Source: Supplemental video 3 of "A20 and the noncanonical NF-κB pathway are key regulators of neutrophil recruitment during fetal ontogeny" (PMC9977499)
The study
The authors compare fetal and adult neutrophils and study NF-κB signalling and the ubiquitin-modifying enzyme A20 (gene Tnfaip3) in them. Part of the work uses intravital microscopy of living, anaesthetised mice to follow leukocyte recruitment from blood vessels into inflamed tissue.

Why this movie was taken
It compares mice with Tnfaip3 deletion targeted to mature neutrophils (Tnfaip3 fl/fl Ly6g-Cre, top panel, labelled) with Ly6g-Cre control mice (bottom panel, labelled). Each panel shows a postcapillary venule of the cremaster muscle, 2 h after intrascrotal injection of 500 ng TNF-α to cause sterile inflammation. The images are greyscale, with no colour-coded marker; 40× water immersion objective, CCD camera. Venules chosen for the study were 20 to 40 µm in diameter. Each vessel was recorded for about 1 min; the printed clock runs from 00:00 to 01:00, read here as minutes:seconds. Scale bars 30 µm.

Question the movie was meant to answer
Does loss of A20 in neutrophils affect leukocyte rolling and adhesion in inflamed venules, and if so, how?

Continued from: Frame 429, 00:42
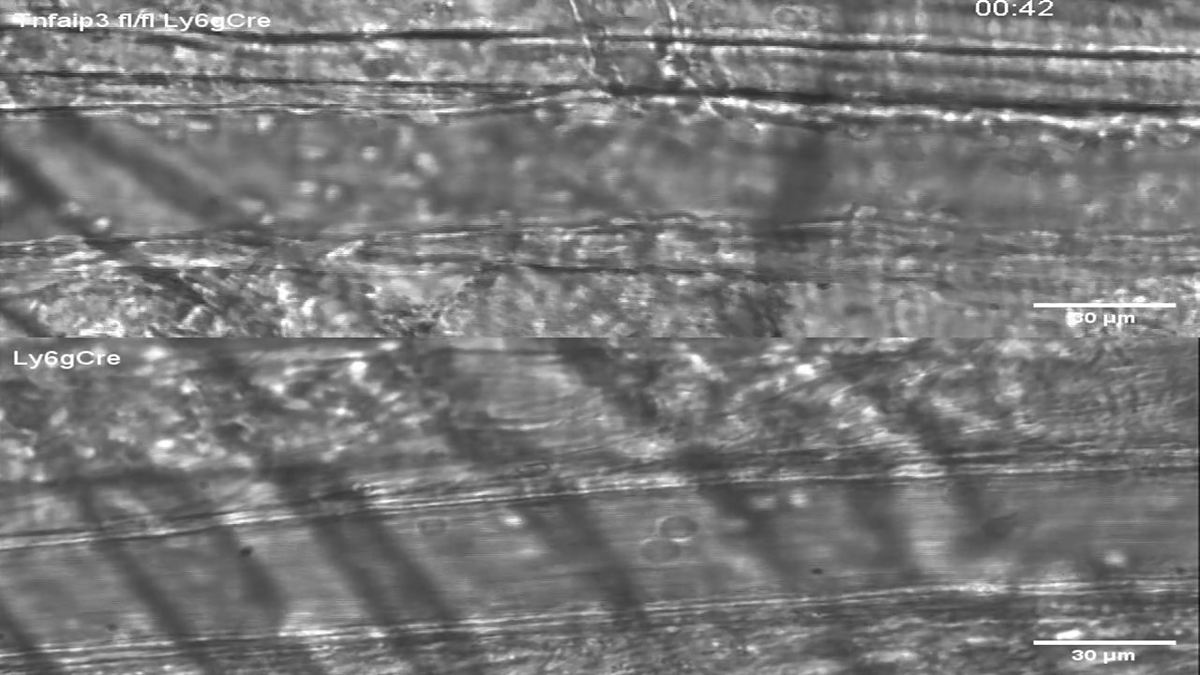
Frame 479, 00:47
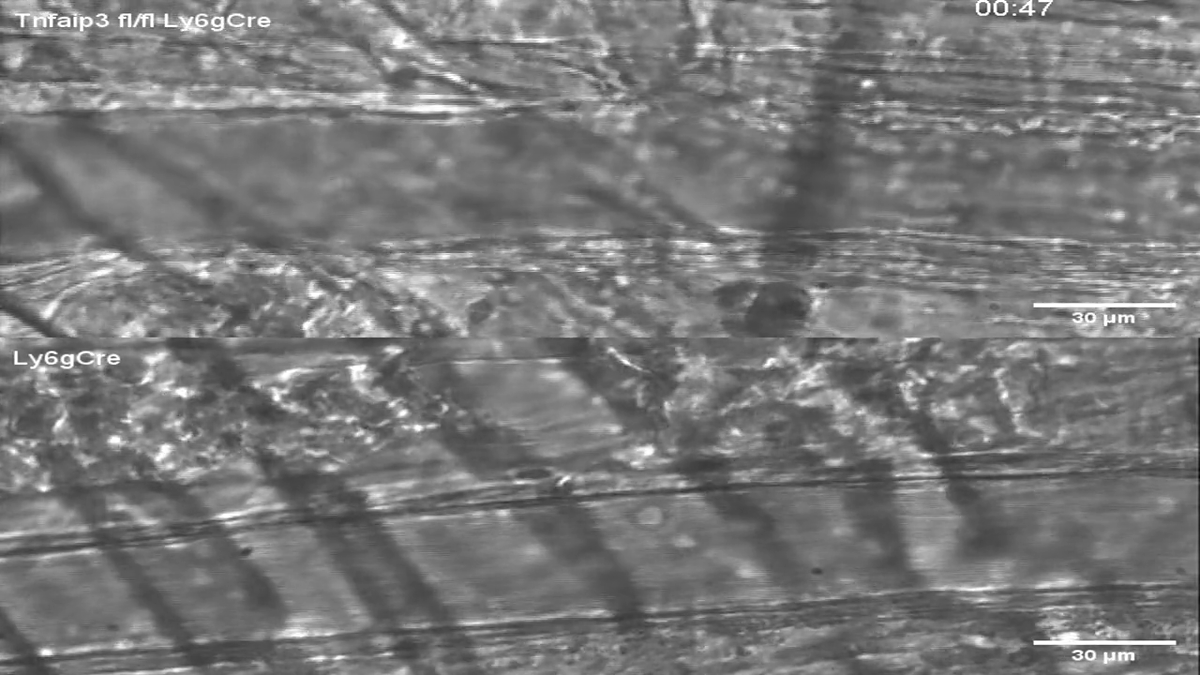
The A20-deficient venule still combines lasting adhesion with rolling. One cell beside the lower wall stays within about 1–2 µm, allowing for tissue shift, from 00:42 to 00:46, as expected if β2 integrins hold it against flow. Along the upper wall, a bright cell creeps downstream at roughly 1 µm/s or less, so it may be rolling very slowly or nearly arrested. A paler cell in the lumen near them seems to cover about 8 µm in a second around 00:44–00:45, a faster roll. At 00:47 the upstream half looks empty and pale bodies crowd downstream, but focus has shifted as at 00:34, so this is not detachment.

In the control venule, a bright leukocyte rolls at about 2–4 µm/s until about 00:46, then covers the next 20 µm or more in about two seconds, perhaps because it lost some wall bonds and caught others further on. The large round cell in mid-lumen and its small pale neighbour keep their places, so firm adhesion continues beside rolling. Control rolling can therefore be slow too; the number of retained cells distinguishes the A20-deficient venule better than rolling speed alone.

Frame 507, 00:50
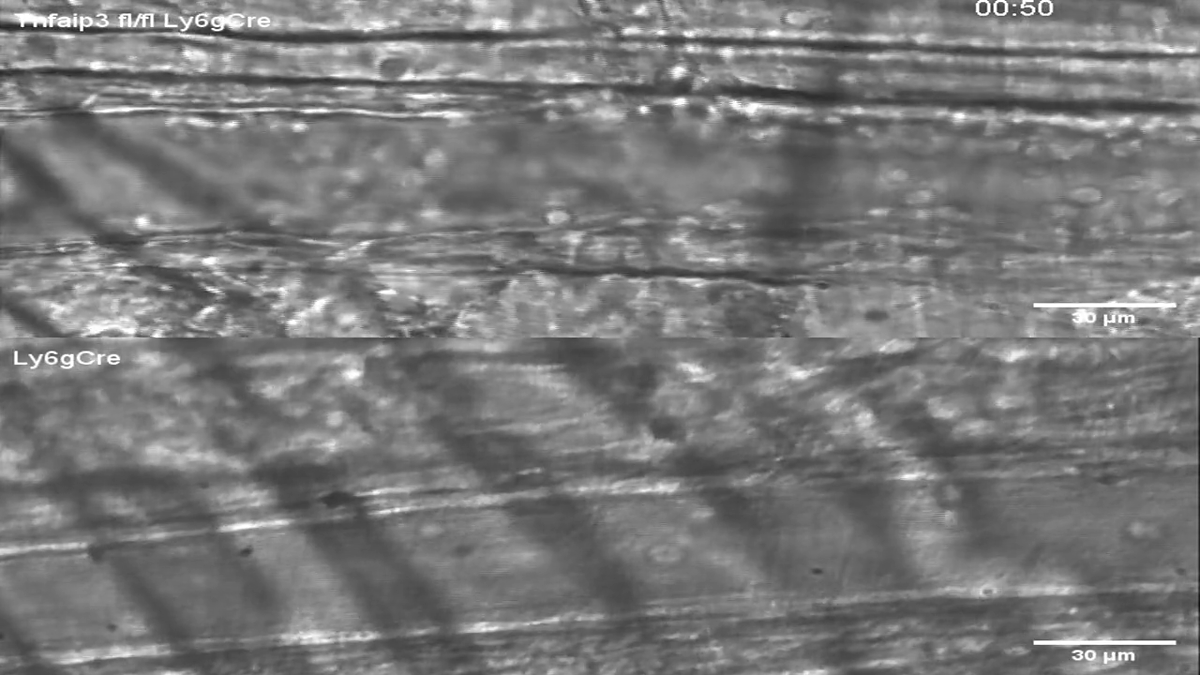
In the A20-deficient venule, a long-held leukocyte probably starts to move again. A cell had kept its place beside the lower wall since about 00:27; after the defocus around 00:48, a similar bright cell lies a few micrometres downstream and rolls at about 4 µm/s. If it is the same cell, its integrin bonds let go while selectin bonds still held it to the wall. The venule otherwise still carries leukocytes along both walls, so the apparently empty upstream half at 00:47 was again a focus effect: pale bodies reappear upstream and small bright ones line the upper wall, too fast for fresh capture. Several round or slightly elongated outlines also appear downstream.

The control venule shows only a few leukocytes at 00:50, but adhesion there persists. The outlined cell in mid-lumen is the one arrested since 00:00, shifted by no more than about 2–3 µm, and its small pale neighbour also stays. The bright roller near the upper wall has slowed again to a few micrometres per second. Denser wall occupancy without A20 persists.

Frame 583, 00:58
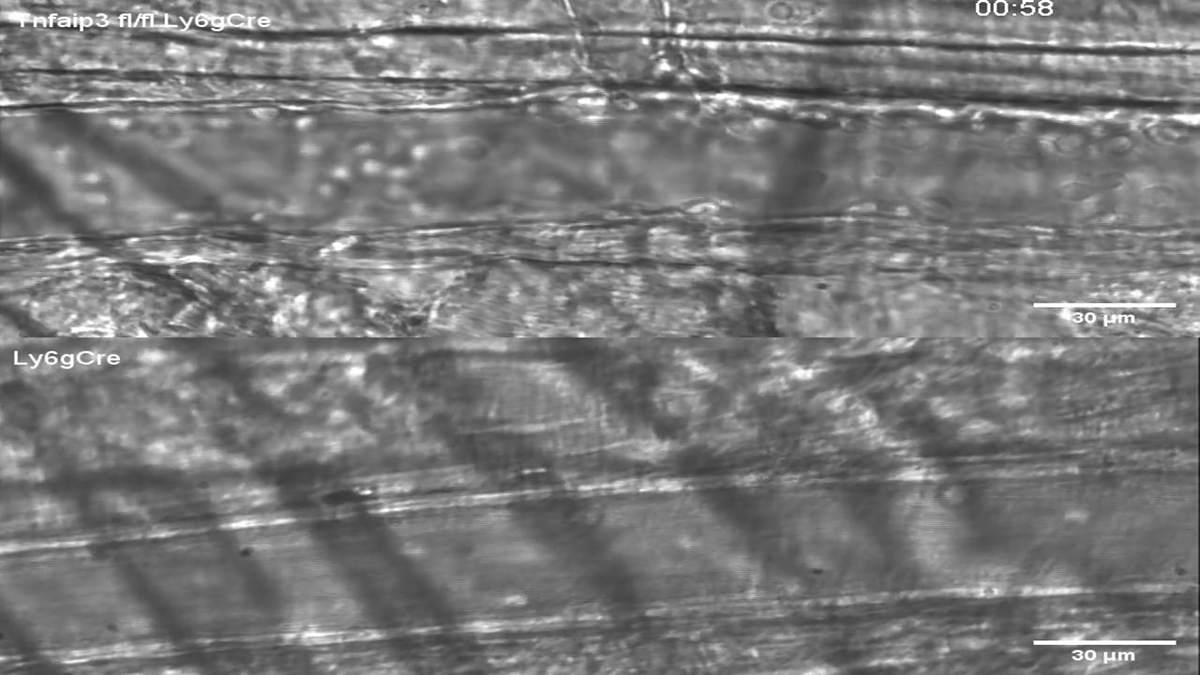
In the A20-deficient venule, leukocytes stay, roll in and stop again. The cell rolling beside the lower wall comes to rest at about 00:53 and does not move again through 00:58, so arrest there seems reversible and repeatable if it is the cell held earlier. Upstream, a loose cluster becomes clear around 00:54. Five or six members keep their places within about 1–2 µm, several where pale cells already lay much earlier, as expected of cells anchored by β2 integrins. Another leukocyte rolls into it, slowing from about 9 to 3 µm/s, so the cluster consists of both arrested and arriving cells. An outlined leukocyte along the upper wall travels at roughly 3–4 µm/s nearby.

The control venule loses an adherent cell. The large round leukocyte, in place for about 54 seconds, leaves just after 00:54 and rolls away at about 6 µm/s, so its integrin bonds probably released while selectin bonds remained. Its pale neighbour stays. Further along, a roller slows almost to a halt around 00:54, and a ring by the upper wall, visible on and off since about 00:10, has not moved appreciably. Adhesion is therefore reversible in both genotypes, and the greater number of retained cells still marks the A20-deficient venule.

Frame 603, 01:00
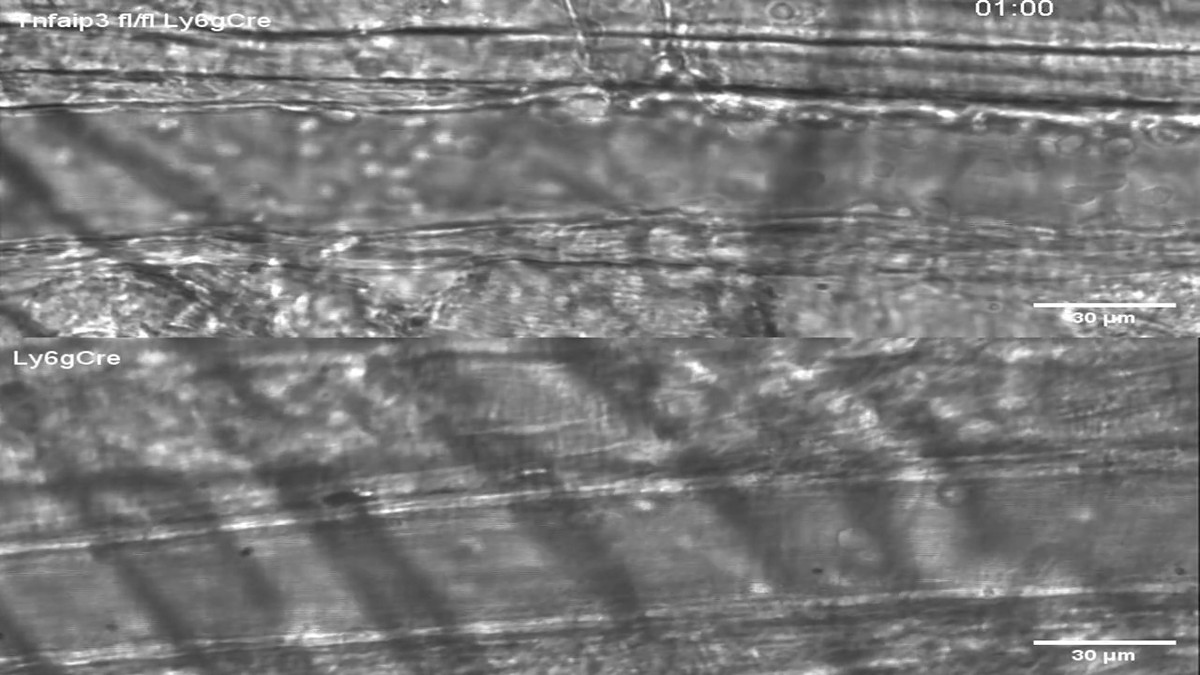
The A20-deficient venule ends the minute still densely lined with leukocytes. Upstream, most members of the crowded cluster keep their places, while the cell that rolled in moves among them at about 3 µm/s. A bright cell near the upper wall moves less than about 2 µm, a creep slow enough to lie between rolling and integrin-mediated arrest. Downstream, three round outlines along the same wall also keep their places, which favours arrest, although two seconds cannot exclude very slow rolling.

In the control venule, a pale cell advances about 2 µm, roughly 1 µm/s. The ring by the upper wall still has not moved, and the small pale cell that stopped in mid-lumen early in the minute is probably still there, though faint. Other cells near the lower wall and in mid-lumen are rolling or only just visible.

Overall, the movie supports rolling and firm adhesion in both genotypes, with more cells retained when neutrophils lack A20. Heightened NF-κB signalling and integrin priming are plausible causes, but two venules with uncertain cell identity, unmeasured flow and shifting focus cannot establish them.

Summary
TNF-α-inflamed endothelium slows passing leukocytes, first through selectin bonds that support rolling, then through β2 integrins that bind ICAM-1 and other ligands and arrest them. Both venules carry out both steps. The A20-deficient venule is already crowded at 00:00, so much of the retention preceded recording. One cell beside its lower wall and a few pale cells in the upstream lumen hold place for most of the minute, apart from focus gaps; another holds from about 00:27 to 00:47. Between them, many leukocytes roll, some at 5–12 µm/s, others slowing to 1–4 µm/s along the upper wall. The apparent emptying upstream at 00:34 and 00:47 follows focus shifts, not detachment.

The control venule holds fewer leukocytes. Most tracked ones roll, from about 1 to 12 µm/s. One round cell stays in place from 00:00 to about 00:54, then rolls away; a small pale cell rolls up at about 11 µm/s, slows beside it at 00:10 and stays; and a ring near the upper wall is fixed from about 00:10. By the 30 s criterion used elsewhere [PMC7700516], the first two, and probably the third, are adherent. The lasting contrast is therefore how many cells stay on the wall, rather than whether cells can roll or stick. Without a marker, neutrophil identity is inferred.

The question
Partly. The A20-deficient venule holds more leukocytes in prolonged wall contact, suggesting increased adhesion when neutrophils lack A20. This shows in its crowded lumen at 00:00, 00:16 and 01:00, and in the cells that hold place for much of the minute, against about three such cells in the control. Rolling is not lost: rolling cells look at least as frequent without A20, and control speeds overlap the slow A20-deficient ones, so an effect on rolling speed is unresolved. Focus changes prevent fair counts, some blurred bodies could already lie outside the wall, and one venule per genotype, unmeasured flow and unknown blood leukocyte counts preclude a general conclusion. NF-κB-driven integrin priming is plausible but not tested here.

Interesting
1. A20-deficient leukocytes form a loose upstream cluster (00:54–01:00). Several members lay there much earlier, and others roll in and slow among them. Adherent cells may capture others, or the endothelium there may present more integrin ligand. The cluster is fairly clear, its cause is not. Labelled Ly6G and ICAM-1, with PSGL-1 or L-selectin blockade, would help separate these.

2. Arrest looks reversible in both genotypes. The round control cell leaves after about 54 s, and a cell beside the A20-deficient lower wall, held to about 00:47, probably rolls on and stops again by 00:53. The control release is certain; the other is moderately so, because defocus interrupts it. Integrin deactivation, a passing shear change or collision with another cell could release them. An integrin-activation probe in tracked cells, with a Cre reporter, could test whether loss of A20 lengthens each arrest.

3. Flow streaks are more evident in the control lumen (00:00, 00:47). Leukocyte crowding may slow blood in the A20-deficient venule, or slower flow may itself favour adhesion. Confidence is low, because focus and optics affect streaks. Measuring centreline velocity and wall shear, and mixing differently labelled control and A20-deficient neutrophils in one venule, would separate these.

